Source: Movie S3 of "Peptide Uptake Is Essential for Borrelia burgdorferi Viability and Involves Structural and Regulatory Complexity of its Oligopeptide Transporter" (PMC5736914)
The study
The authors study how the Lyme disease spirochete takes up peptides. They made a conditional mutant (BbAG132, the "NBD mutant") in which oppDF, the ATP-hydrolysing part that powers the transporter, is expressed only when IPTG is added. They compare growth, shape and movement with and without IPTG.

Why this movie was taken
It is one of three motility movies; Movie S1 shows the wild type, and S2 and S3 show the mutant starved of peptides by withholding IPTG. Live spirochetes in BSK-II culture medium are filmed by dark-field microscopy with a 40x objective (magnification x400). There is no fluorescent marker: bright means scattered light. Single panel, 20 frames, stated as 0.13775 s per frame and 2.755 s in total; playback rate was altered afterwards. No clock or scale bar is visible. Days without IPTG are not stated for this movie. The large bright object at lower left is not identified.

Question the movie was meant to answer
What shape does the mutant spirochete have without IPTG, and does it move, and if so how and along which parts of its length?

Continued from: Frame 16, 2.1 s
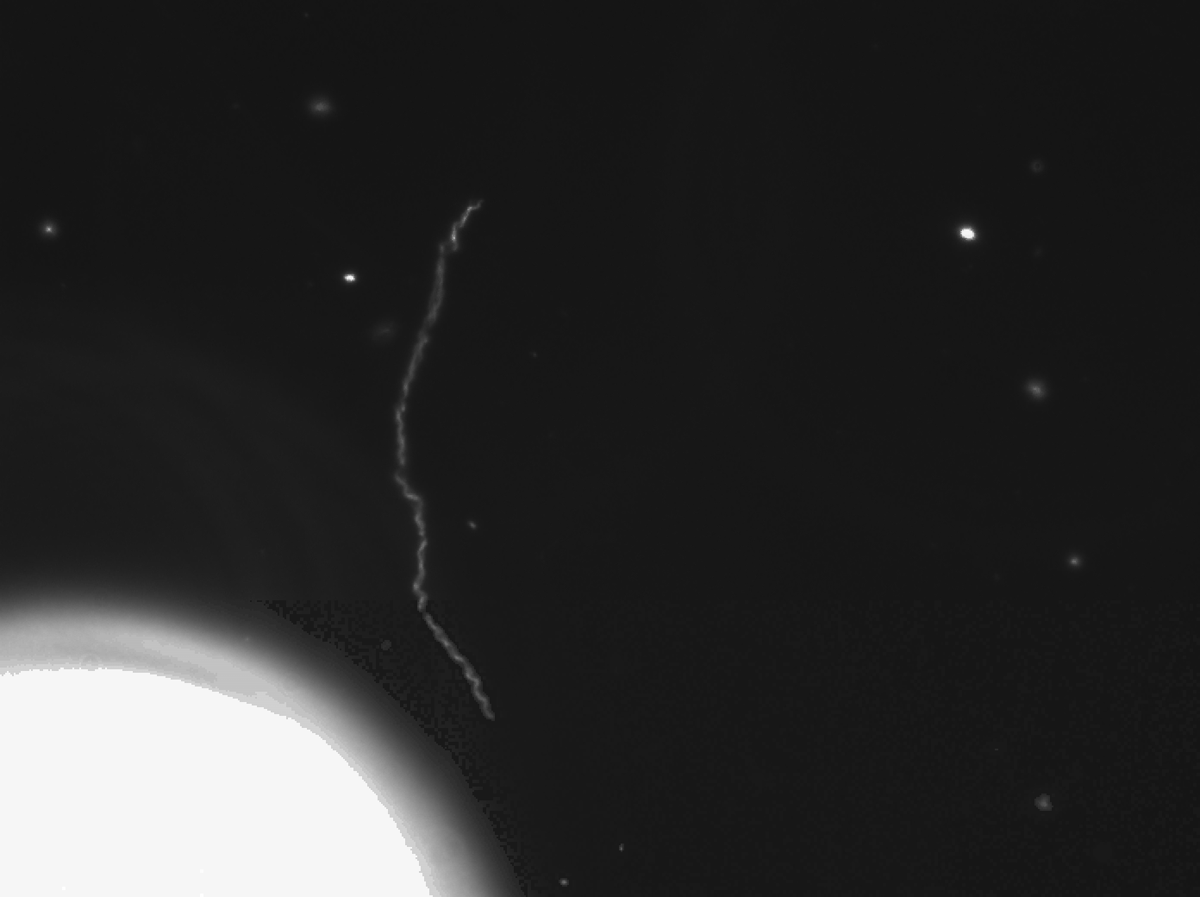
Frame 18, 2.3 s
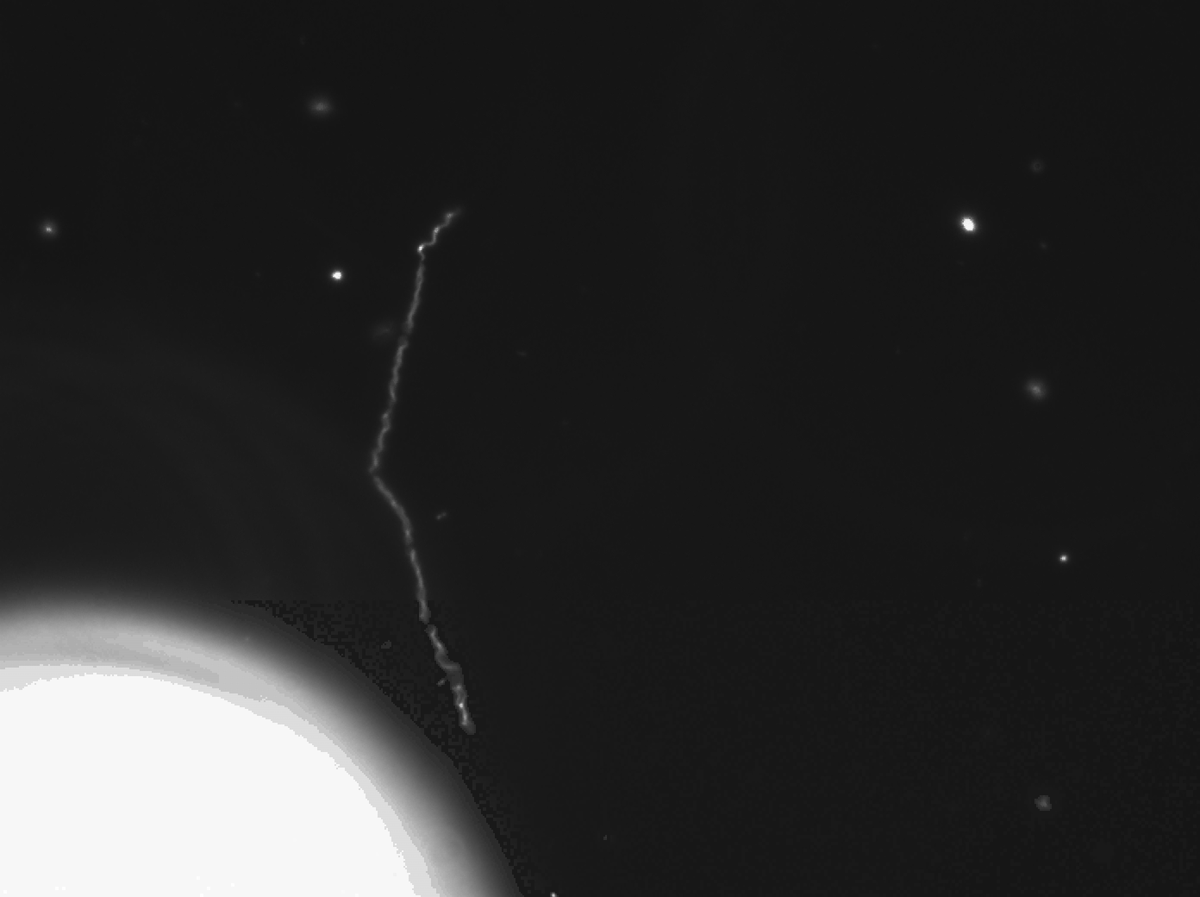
The starved mutant refolds at its familiar sites, and the pole that had stayed beside the bright object finally shifts. The end segment swings into line as its tip moves sideways, then one frame interval later is sharply angled again, with its zigzag intact and a bright point at the junction. In that second interval the tip stays put while the junction moves sideways, farther than the nearest free particle does, so flagellar torque still seems to be folding it there.

The mid-body step sharpens into a single angle at the dim gap. This favours a flexible site there, possibly a narrowing or cell junction, over a bend travelling from the pole.

The last segment, beside the formerly held pole, swings to one side at its gap at 2.2 s. By 2.3 s it is stepped in the opposite sense, and the pole has jumped by about 6% of the cell's length in one frame interval, farther than nearby particles moved. Temporary adhesion followed by release would look like this, and torque at the last gap may have helped. The middle and the particle beside it move about as far as each other, so drift may account for much of the middle's shift. The two ends have not advanced along the cell's axis, so it is still not a run.

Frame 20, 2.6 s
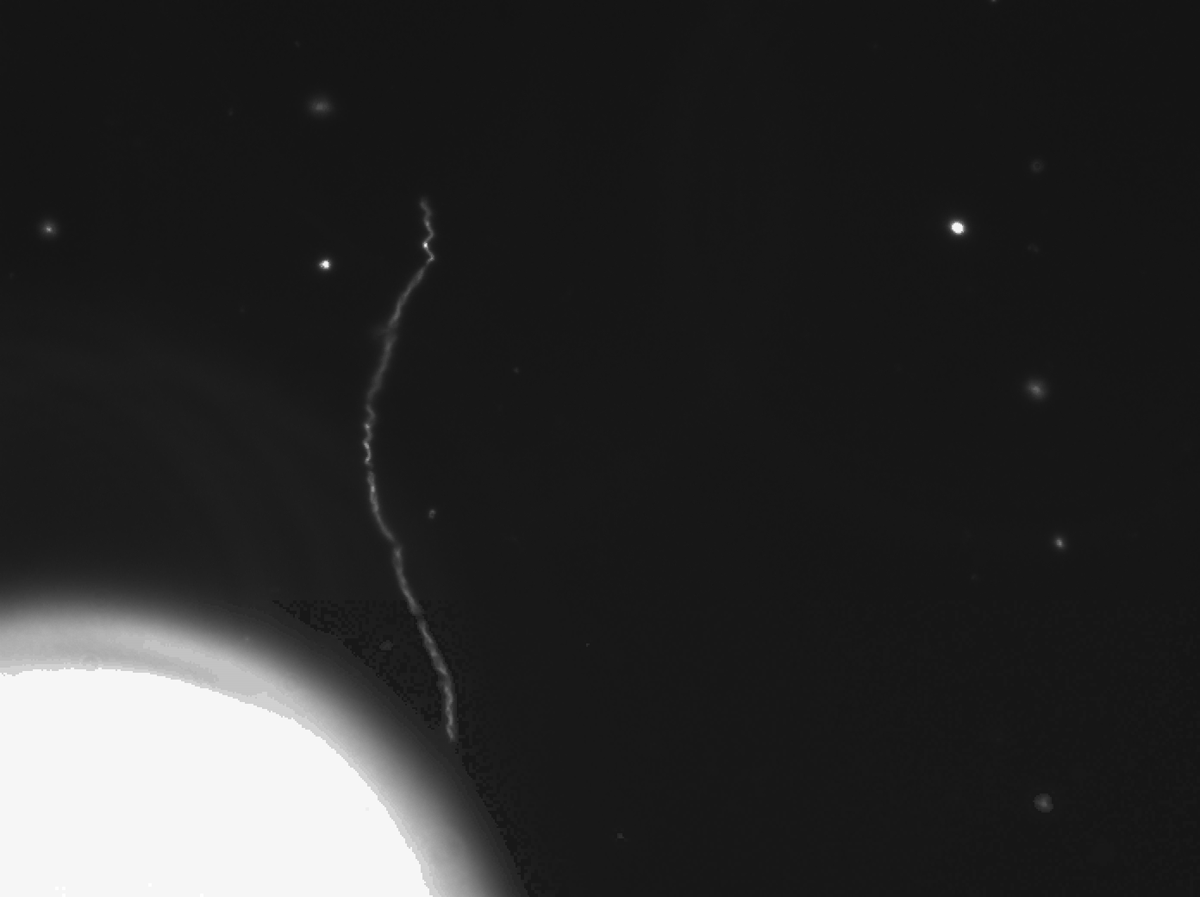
The starved mutant swings its end segment across the body axis in two frame intervals, still without a run. The segment lines up with the body, then angles to the opposite side with its zigzag intact. The tip sweeps about three times as far as nearby particles, while the junction moves slightly against their drift, so flagellar torque is probably acting there. I earlier read this as folding and release, but a bent segment rotating about the body axis would also look alternately angled and straight.

The mid-body angle holds at 2.5 s, then opens into a smooth curve with deeper zigzag in the segment on its free-end side, and a small step sharpens at the next gap toward the bright object. Bending at mid-body is therefore reversible, while the dim gap stays where it was along the cell. The pole by the object shifts again, so it is no longer held.

The two ends move slightly apart as the body straightens. Powered but poorly coordinated bending fits best, although 2.6 s cannot exclude later swimming or tie this to peptide starvation alone.

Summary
*B. burgdorferi* moves by rotating flagella inside its periplasm, which bend the cell cylinder. Swimming runs require both polar sets to cooperate. Without IPTG, this mutant should lack the OppDF ATPases that power peptide import. Its flagellar motors run on ion gradients, so bending could continue.

The filament is long and thin, and seven dim gaps divide it into eight nearly equal segments throughout. The short end segment keeps its zigzag while repeatedly folding and aligning at the first gap (0.4–2.3 s), then crosses to the opposite side of the body (2.6 s). Beside mid-body, zigzag deepens within one segment (0.7 s) and tightens to a kink (0.8 s). Bends then form and relax at the mid-body gap (1.1–2.5 s) and at the gaps nearer the bright object.

The opposite pole holds its place until about 2.1 s, then jumps at 2.3 s. Free particles drift sideways with the body, so flow explains much of its displacement. Repeated local folding, and junction movement against the drift at the end, are the better evidence for active bending.

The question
The movie answers much of it. This starved mutant is a segmented filament about five times as long as the wild-type cell in Movie S1, with persistent zigzag in its end segment and variable waves elsewhere. It moves by flexing at several places. The strongest recurrent bends lie at five of the seven gaps: the end-segment junction, mid-body and the three nearer the bright object. Steep waves also form inside a segment (0.7–1.0 s). It makes no visible run along its axis. The wild-type cell in S1 travels about a quarter of its length in a second, flexes and goes back, although drift may add to that.

The frame rate cannot separate travelling from standing waves. One cell filmed for under 3 s, with no IPTG-supplied mutant, cannot show that starvation caused this behaviour. Later work did find Opp-starved cells up to about tenfold elongated, motile but poorly regulated (PMC12830385).

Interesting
1. The dim gaps stay at about eighths of the length, whether bent or straight, and the wild-type cell lacks them. I am confident they are fixed to the cell, but not what they are. *B. burgdorferi* sets up its next division sites at quarter positions before dividing (PMC13393453), so three rounds of growth without separation would give this spacing. Against that, septa could not be seen in elongated Opp-starved cells, whose flattened centres lacked flagellar overlap (PMC12830385); breaks between flagellar bundles are the alternative. Membrane dye, cell-wall labelling and cryo-electron tomography would distinguish these.

2. Neighbouring segments carry different waves, with a deep zigzag stopping at the gaps on each side (0.7 s). Flagella at new internal poles, or joined cells, could drive segments separately. Confidence is low to moderate, and rotation of a fixed bend could mimic folding at the first gap. Labelled flagella and faster three-dimensional imaging could test this; adding IPTG back would show whether division and coordinated swimming recover.

3. One pole resists sideways drift for about 2 s, then moves about 6% of the cell's length in one frame interval. Temporary adhesion followed by release fits well. Confidence is moderate, because local flow near the object may be slower. Surface-focused imaging, non-adhesive glass and flow tracking would test it.

